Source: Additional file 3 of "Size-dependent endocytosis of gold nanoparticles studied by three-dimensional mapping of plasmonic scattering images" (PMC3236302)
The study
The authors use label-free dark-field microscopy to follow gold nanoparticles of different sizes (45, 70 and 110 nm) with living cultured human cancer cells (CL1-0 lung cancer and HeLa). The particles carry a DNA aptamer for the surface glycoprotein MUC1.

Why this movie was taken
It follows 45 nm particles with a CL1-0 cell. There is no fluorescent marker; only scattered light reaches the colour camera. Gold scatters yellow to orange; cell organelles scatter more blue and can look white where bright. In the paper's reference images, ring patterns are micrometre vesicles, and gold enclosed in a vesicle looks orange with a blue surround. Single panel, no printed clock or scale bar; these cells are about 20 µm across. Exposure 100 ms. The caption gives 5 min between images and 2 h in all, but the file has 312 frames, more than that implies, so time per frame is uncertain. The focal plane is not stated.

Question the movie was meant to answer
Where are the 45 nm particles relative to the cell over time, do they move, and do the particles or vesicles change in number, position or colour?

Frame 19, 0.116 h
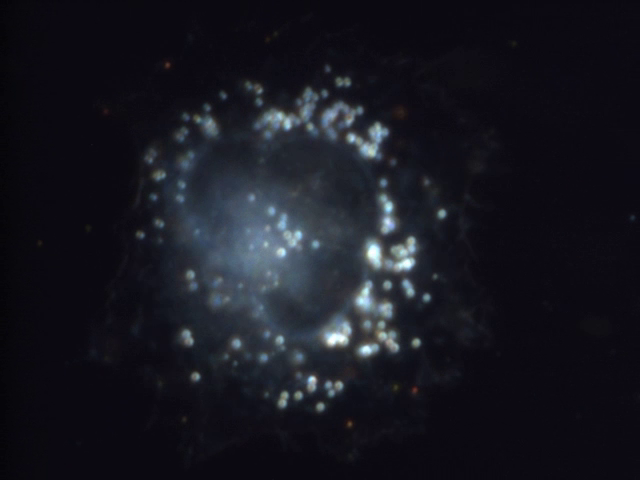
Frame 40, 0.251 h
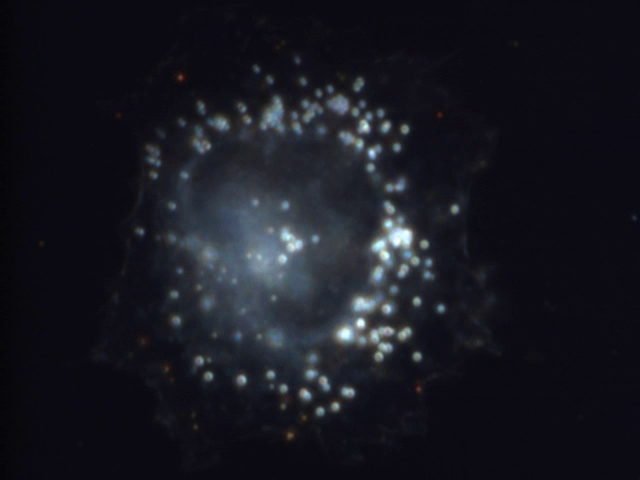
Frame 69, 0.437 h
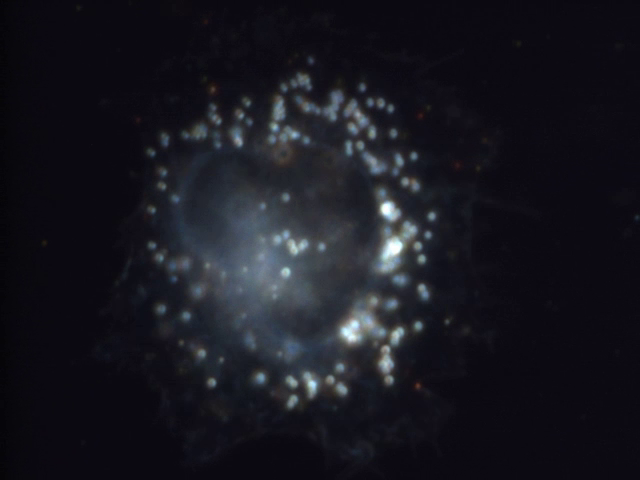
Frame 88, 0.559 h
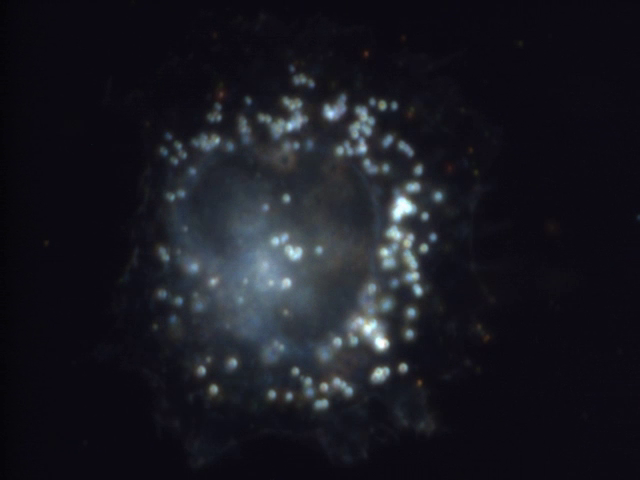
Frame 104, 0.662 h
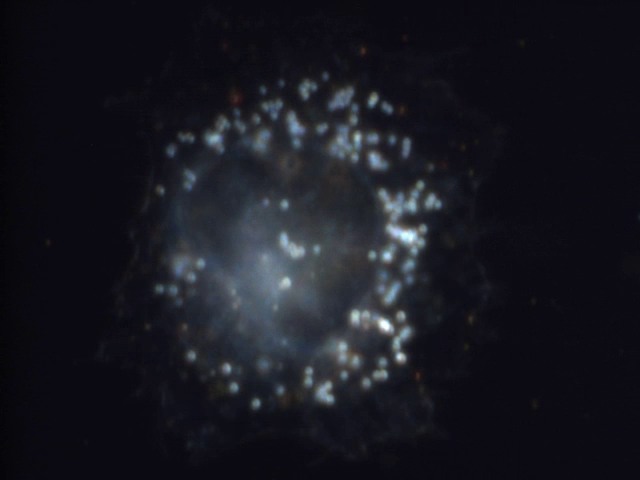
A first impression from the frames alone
Gold-like spots move inward from several sides, slow among the granules, and do not all start together. Seen: red or orange spots over the lamella converge on the nucleus, while spots outside move only with the stage. One followed spot covers about 0.1 µm/min on the nominal clock and slows once among the granules; a lower-margin spot lies nearly still until about 0.5 h and then travels inward. Established: surface particles coupled to actin can follow retrograde flow. Inference: the delayed start suggests a switch in attachment (release from glass, particle clustering, or recruitment of enough receptors to engage actin), and the slowing may mark the lamella-to-cell-body boundary or a change of carrier. Early-endosome carriage is not excluded.

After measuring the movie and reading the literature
Gold spots drift inward over a cell's edge
In one filmed cancer cell, all of about 46 tracked gold-like spots that moved drifted toward the cell's centre while spots on bare glass stayed put, and the cell's own surface texture mostly drifted inward too; one spot sat still for about a quarter of the movie before moving, for reasons the movie cannot settle.

What cannot be tested comes first. There is no actin or endosome marker, no inhibitor and no second movie: the other deposited file, captioned 70 nm and HeLa, is frame-for-frame identical. Everything below is one cell.

Within that cell the inward motion is real. After removing stage drift with seven gold spots on the glass, gold-like spots over the thin outer cytoplasm draw radial streaks while glass spots shrink to points. Of 61 segments that moved more than 10 pixels, 49 pointed at the centre, 12 were oblique and none pointed outward; joined, they are about 46 particles, all net inward. Median segment speed is 0.64 px per frame, about 0.17 µm/min on a nominal clock that is itself doubtful.

Retrograde flow is the likeliest carrier but is inferred. With gold masked, the texture around 27 segments drifted inward in 22, was unresolved at zero in 5, and outward in none. Speeds, however, did not match particle by particle: only 10 peaks were resolved, 6 agreed within 0.25 px/frame, and there was no correlation. Sector averages also disagree up to about twofold, and two of seven sectors were uninformative. Shared direction is shown, shared speed is not, and slow vesicle transport or edge contraction remains possible.

The starts are staggered mostly because particles appear at different times and usually move when first detected. One clear delay exists. A lower-right spot stayed almost still and then moved at 0.41 px/frame, with a fitted break at index 79, while a neighbour had moved inward long before. Its brightness did not jump, which argues against clustering. The adjacent lamella became about twice as textured some ten frames earlier. That timing is suggestive only: it is one event, and a scan found 12 bursts around the cell with no other stalled-then-moving spot to test. The cause of the start is open.

Slowing is seen in single tracks, such as the upper-left spot at frames 132-152, but not at a shared radius, so a boundary or carrier change is not supported.

The source paper says gold attaches to matrix and moves toward the cell centre, and draws it in Fig. 5b, without rates, mechanism or delays; Figs 3, 6, 7 and Additional file 1 add no tracks. The nearest known result is papillomavirus riding actin flow on HeLa protrusions, with single particles pausing while others continue. This is a new case of a known kind, of modest interest; the single stall is a lead, not a finding.

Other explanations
1) Vesicle or early-endosome carriage, including slow motor transport: against it, 0 of 61 outward segments and few fast runs (99% below 1.5 px/frame); for it, gold and texture speeds do not match particle by particle. With about 23 s frames, fast reversals between frames would be missed. Probability 0.15.
2) Stage drift or whole-cell motion: against it, glass spots fixed and motion converges from opposite sides. Left-margin shift of the cell may add to left-side motion. As sole cause 0.03.
3) Whole-edge contraction dragging gold and texture together: shared direction would look the same; edge position was not measured all round. Probability 0.07.
For C's start: 4) clustering: no brightness step, 0.1. 5) Recruitment or engagement of receptors without clustering: invisible here, 0.25. 6) Chance detachment from glass or matrix, unrelated to the burst: 12 bursts make coincidence easy, 0.25. 7) Focus artefact: no sharpness step and about 40 px of real displacement, 0.05.
For slowing: 8) lamella/cell-body boundary: no shared radius; obstacles or crowding fit single pauses equally. 0.2.

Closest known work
PMC2518865 (nearest; opened by passages): HPV-16 on HeLa protrusions moves with actin retrograde flow at 2.2±0.8 µm/min, and single particles show short stationary periods while others continue. Same: directed inward travel with individual stops. Differs: virus, filopodia, about tenfold faster than the nominal rate here, flow measured and inhibited. Left as new here: only gold with a MUC1 aptamer on a CL1-0 lamella, and one long stall.
PMC3236302 (source, opened): same cell; inward movement stated and drawn, no rates or mechanism.
PMC5299216 (opened by passages): beads on 3T3 lamellipodia move like RFP-actin (46 v 51 nm/s); much faster, actin measured.
PMC2535565 (opened by passages): lamellum flow 0.05-2.5 µm/min, lamellipodium 0.5-7; the nominal 0.17 µm/min falls in the lamellum range; no surface particles.
PMC4493577 (listing only, not opened): rabies virus and filopodia.

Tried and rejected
Independent replication: second movie is the same file. Gold speed matched to local texture speed: direction agrees (22 of 27 inward, 5 zero, 0 outward), speed does not correlate in the 10 resolved cases (rho -0.02), so the earlier claim of comparable speed was dropped. Ruffle bursts as a general start signal: 12 bursts flagged, several in low-contrast sectors; 4 track pairings, of which two (track 14 and C, burst at index 65) changed only 0.11 to 0.19 and 0.12 to 0.24 px/frame, track 14 probably being C itself, and two left-side tracks (91: -0.45 to -0.02; 53: -0.03 to -0.15) do not show a start. General slowing at the granule ring: not found. Brightness jump before C starts: not found. Delayed starts as common: only C; track 21 was slow at first (0.14 px/frame) but alternates afterwards, and track 9 reads 0.09 then 1.44 px/frame from frame 25 but was not checked by eye. Texture flow right at C before the burst: inconsistent between lags (0.60 and -0.50 px/frame), so slip against flow is not shown. A check stopped on a frame-edge error after three tracks; the other checks were redone in a check.

